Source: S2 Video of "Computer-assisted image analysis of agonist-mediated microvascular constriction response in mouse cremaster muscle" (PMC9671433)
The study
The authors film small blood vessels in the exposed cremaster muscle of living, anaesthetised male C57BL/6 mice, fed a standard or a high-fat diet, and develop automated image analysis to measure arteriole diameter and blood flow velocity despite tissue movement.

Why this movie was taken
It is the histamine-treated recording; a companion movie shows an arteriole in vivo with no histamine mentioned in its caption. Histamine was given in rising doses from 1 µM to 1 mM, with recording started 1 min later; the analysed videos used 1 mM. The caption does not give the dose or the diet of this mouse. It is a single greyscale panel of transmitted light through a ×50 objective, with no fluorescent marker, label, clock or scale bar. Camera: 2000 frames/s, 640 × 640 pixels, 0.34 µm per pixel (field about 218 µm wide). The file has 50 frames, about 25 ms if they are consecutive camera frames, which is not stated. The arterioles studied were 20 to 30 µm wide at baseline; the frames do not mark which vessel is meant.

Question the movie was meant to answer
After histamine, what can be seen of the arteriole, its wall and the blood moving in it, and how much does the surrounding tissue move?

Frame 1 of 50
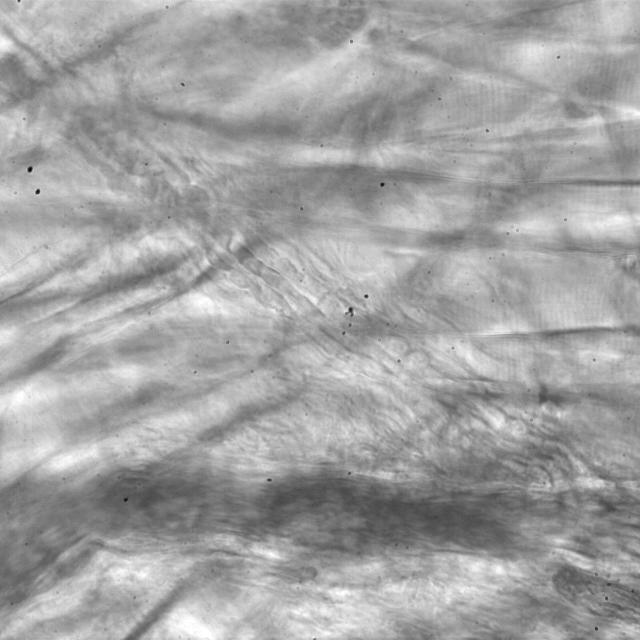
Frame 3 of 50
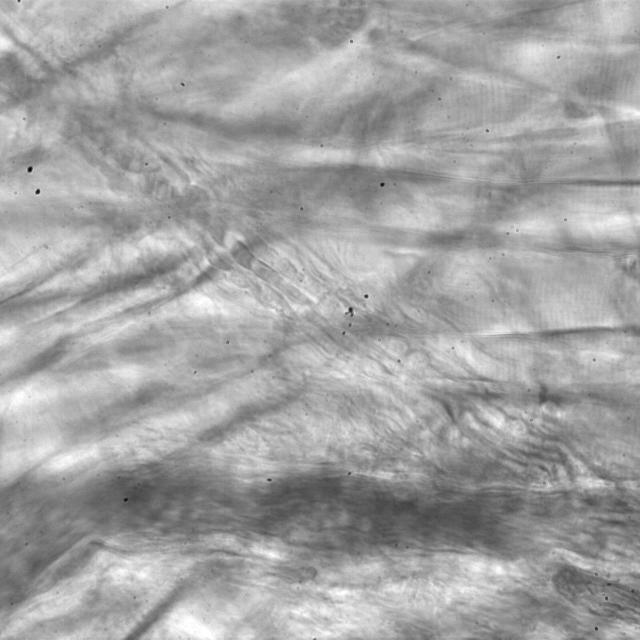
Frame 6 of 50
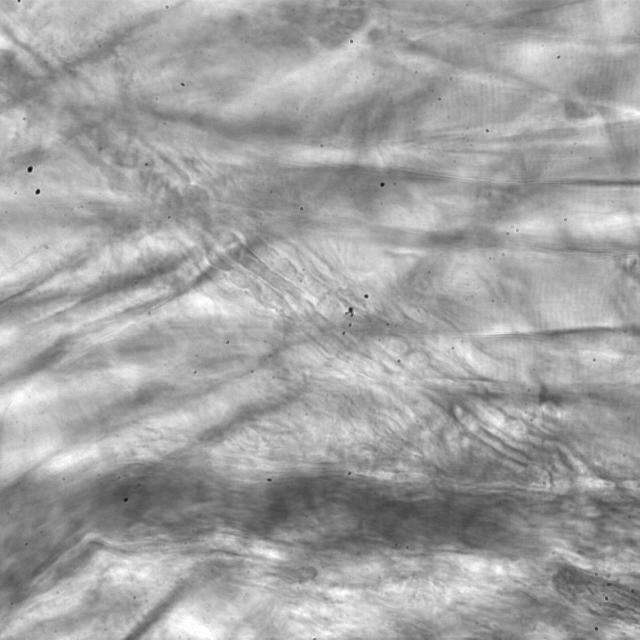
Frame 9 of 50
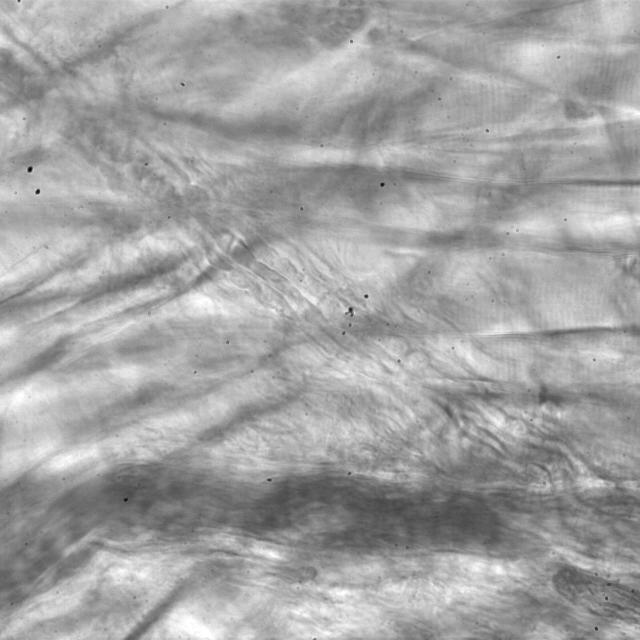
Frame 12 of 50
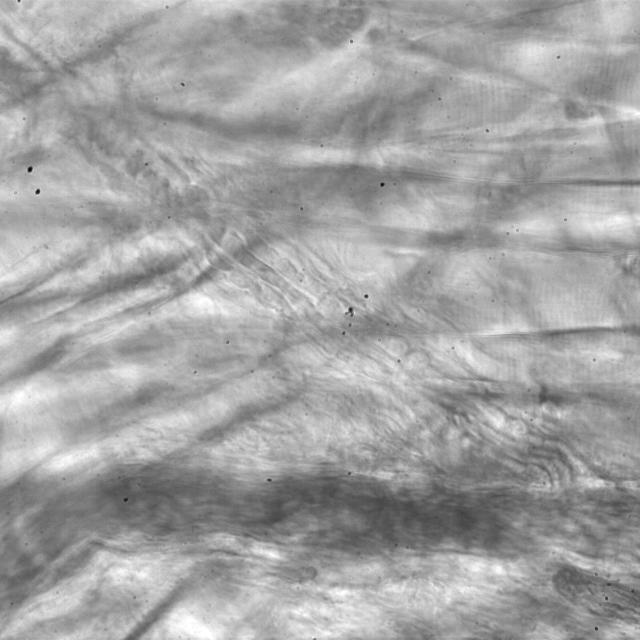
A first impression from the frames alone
Branch lumen is close to one red cell wide inside a much wider set of fixed parallel lines, as in a strongly constricted vessel with a folded wall. Seen: two fixed lines about 8 µm apart bound the moving cells, and further fixed fine lines run parallel outside them across a strip much wider than the moving column. The notes put the same vessel at about 25 µm wide in the companion recording, and the broad vessel at about 43 µm against about 27 µm here. Established: a contracting arteriole thickens its wall and throws its inner lining into lengthwise folds; histamine dilates in some beds and constricts in others. Inference: both vessels were narrowed, the branch far more than its parent, so small branches may respond more strongly. The movie has no baseline of its own, and order, dose and focal plane are not documented.

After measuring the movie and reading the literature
Histamine squeezes an arteriole to red-cell width
After histamine, a small muscle artery that had been about 25 µm wide carries blood through a channel about 7 µm wide in its narrowest stretch, while the larger vessel feeding it narrows by about a third; the source paper already shows this constriction, and the fine lines around the branch are not shown to be a folded lining.

What cannot be tested comes first. This is one branch and one parent vessel in one mouse, with no vehicle control, focal series or wall label. S4 is this same movie with a border drawn, so there is no independent repeat.

The narrowing itself is firm. The tissue is still (shift at most 0.05 pixel), so brightness variance picks out moving blood. At one threshold the branch is 11.9 µm wide above, 6.8 in the middle and 7.8 below, against 25.5 µm at baseline; the broad vessel goes from 43.4 to 28.9 µm. All 3 branch segments narrowed more, in per cent, than the parent. Halves of the movie agree, and a capillary in the field did not narrow. The authors' own borders give similar widths.

Blood leaves the broad vessel into the branch in both recordings, so both are arterioles. Assuming 2000 frames per second, cells run at 1.7 mm/s in the 11.9 µm part and 4.35 mm/s in the 6.8 µm part. Diameter squared times speed is 241 and 201, roughly conserved, as expected if the narrow column is the whole lumen. The lowest segment goes against this (426), but its speed is poorly tracked. Compared with baseline (1235) the two well-tracked values mean flow is about one fifth to one sixth.

The wall reading is only partly supported. Fixed lines do follow the branch: texture in that direction is common within 20 µm of it and nearly absent beyond (about 1 of 209 patches). But the strip is lopsided, its limits blur in the lower segment, and similar lines flank the wide baseline vessel. Beside the column I see rounded bumps 6-8 µm deep, by eye. A wall of constant area would reach 5-8 µm for an assumed 2-4 µm at baseline. I infer contracted wall cells, with outer connective tissue beyond; a folded inner lining is neither shown nor excluded.

The source paper already makes the main point. Fig 8 is this field at baseline and after 1 mM histamine, and Fig 10 plots constriction with partial recovery. It does not measure the parent. Its quoted 3.46 µm and falling velocity do not match this branch and may be group means.

What is left is the unequal response of one pair. Stronger constriction of small arterioles is already stated for NPY in rat muscle, and a narrowed parent lowers pressure downstream. The finding is real, ordinary and mostly published.

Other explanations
(1) Focus artefact, wide perfused lumen at another depth: about 4%. For: focal plane undocumented, and the lowest segment breaks flow conservation. Against: speed rises as width falls between the two well-tracked segments; capillary width not reduced.
(2) Handling, pressure or time rather than histamine: about 15%. For: no vehicle arm; one field. Against: Fig 10 plots stable diameter over 18 min, a fall after 1 mM histamine and partial recovery after it is stopped.
(3) Fixed lines are lengthwise folds of the inner lining: about 15-20%, unlabelled. For: they run along the vessel and stop about 20 µm from it. Against: many lie 9-15 µm outside the moving column, beyond a 5-8 µm wall; similar lines flank the wide vessel.
(4) Lines are unrelated fibres: about 10%. For: asymmetry, and patches of parallel lines continue in the lower segment. Against: beyond 20 µm this direction is almost absent.
(5) Smaller branches in general respond more: not testable with 1 pair. The parent's own narrowing may lower pressure in the branch and add to its narrowing.

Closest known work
PMC9671433 (opened): the same recording and the same constriction. Left over: the unmeasured branch-against-parent difference and the wall texture.
PMC5789721 (opened, passages): rat gluteus maximus arterioles in vivo; states NPY constriction is greatest in distal and least in proximal arterioles, citing Al-Khazraji 2015. Same order dependence; different agonist, species and muscle. Left as new: only the agonist and muscle, in one pair.
PMC6531769 (opened, passages): rat iris; H1 or H2 blockers constrict arterioles, so histamine dilates there. Opposite direction.
PMC9481242 (opened, passages): optogenetic brain arteriole constriction; the passages gave no wall geometry.
PMC4497677 (not opened, abstract opening): histamine dilates mouse ear vessels. PMC12428398 (not opened, opening only): coarse lengthwise folds of the elastic lamina in mammary arteries, much larger vessels. Payne et al., cited by the source for histamine constriction above 1 µM, was not opened.

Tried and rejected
My first version said red cells in both vessels ran faster than at baseline: withdrawn, since the upper branch (1.7 mm/s) is no faster than baseline (about 1.9 mm/s). It also mixed thresholds; one threshold is now used. It counted S4 as a repeat: withdrawn, as S4 is S2 with a line drawn.
Thresholds of 35-50% fail for the broad vessel (14.5-26.5 µm) because its centre is dense and varies little. The lowest branch segment's speed is unreliable. The waist near (190,205) was not interpreted because a dark out-of-focus band crosses it. Drift was rejected. Bump size was not measured automatically.

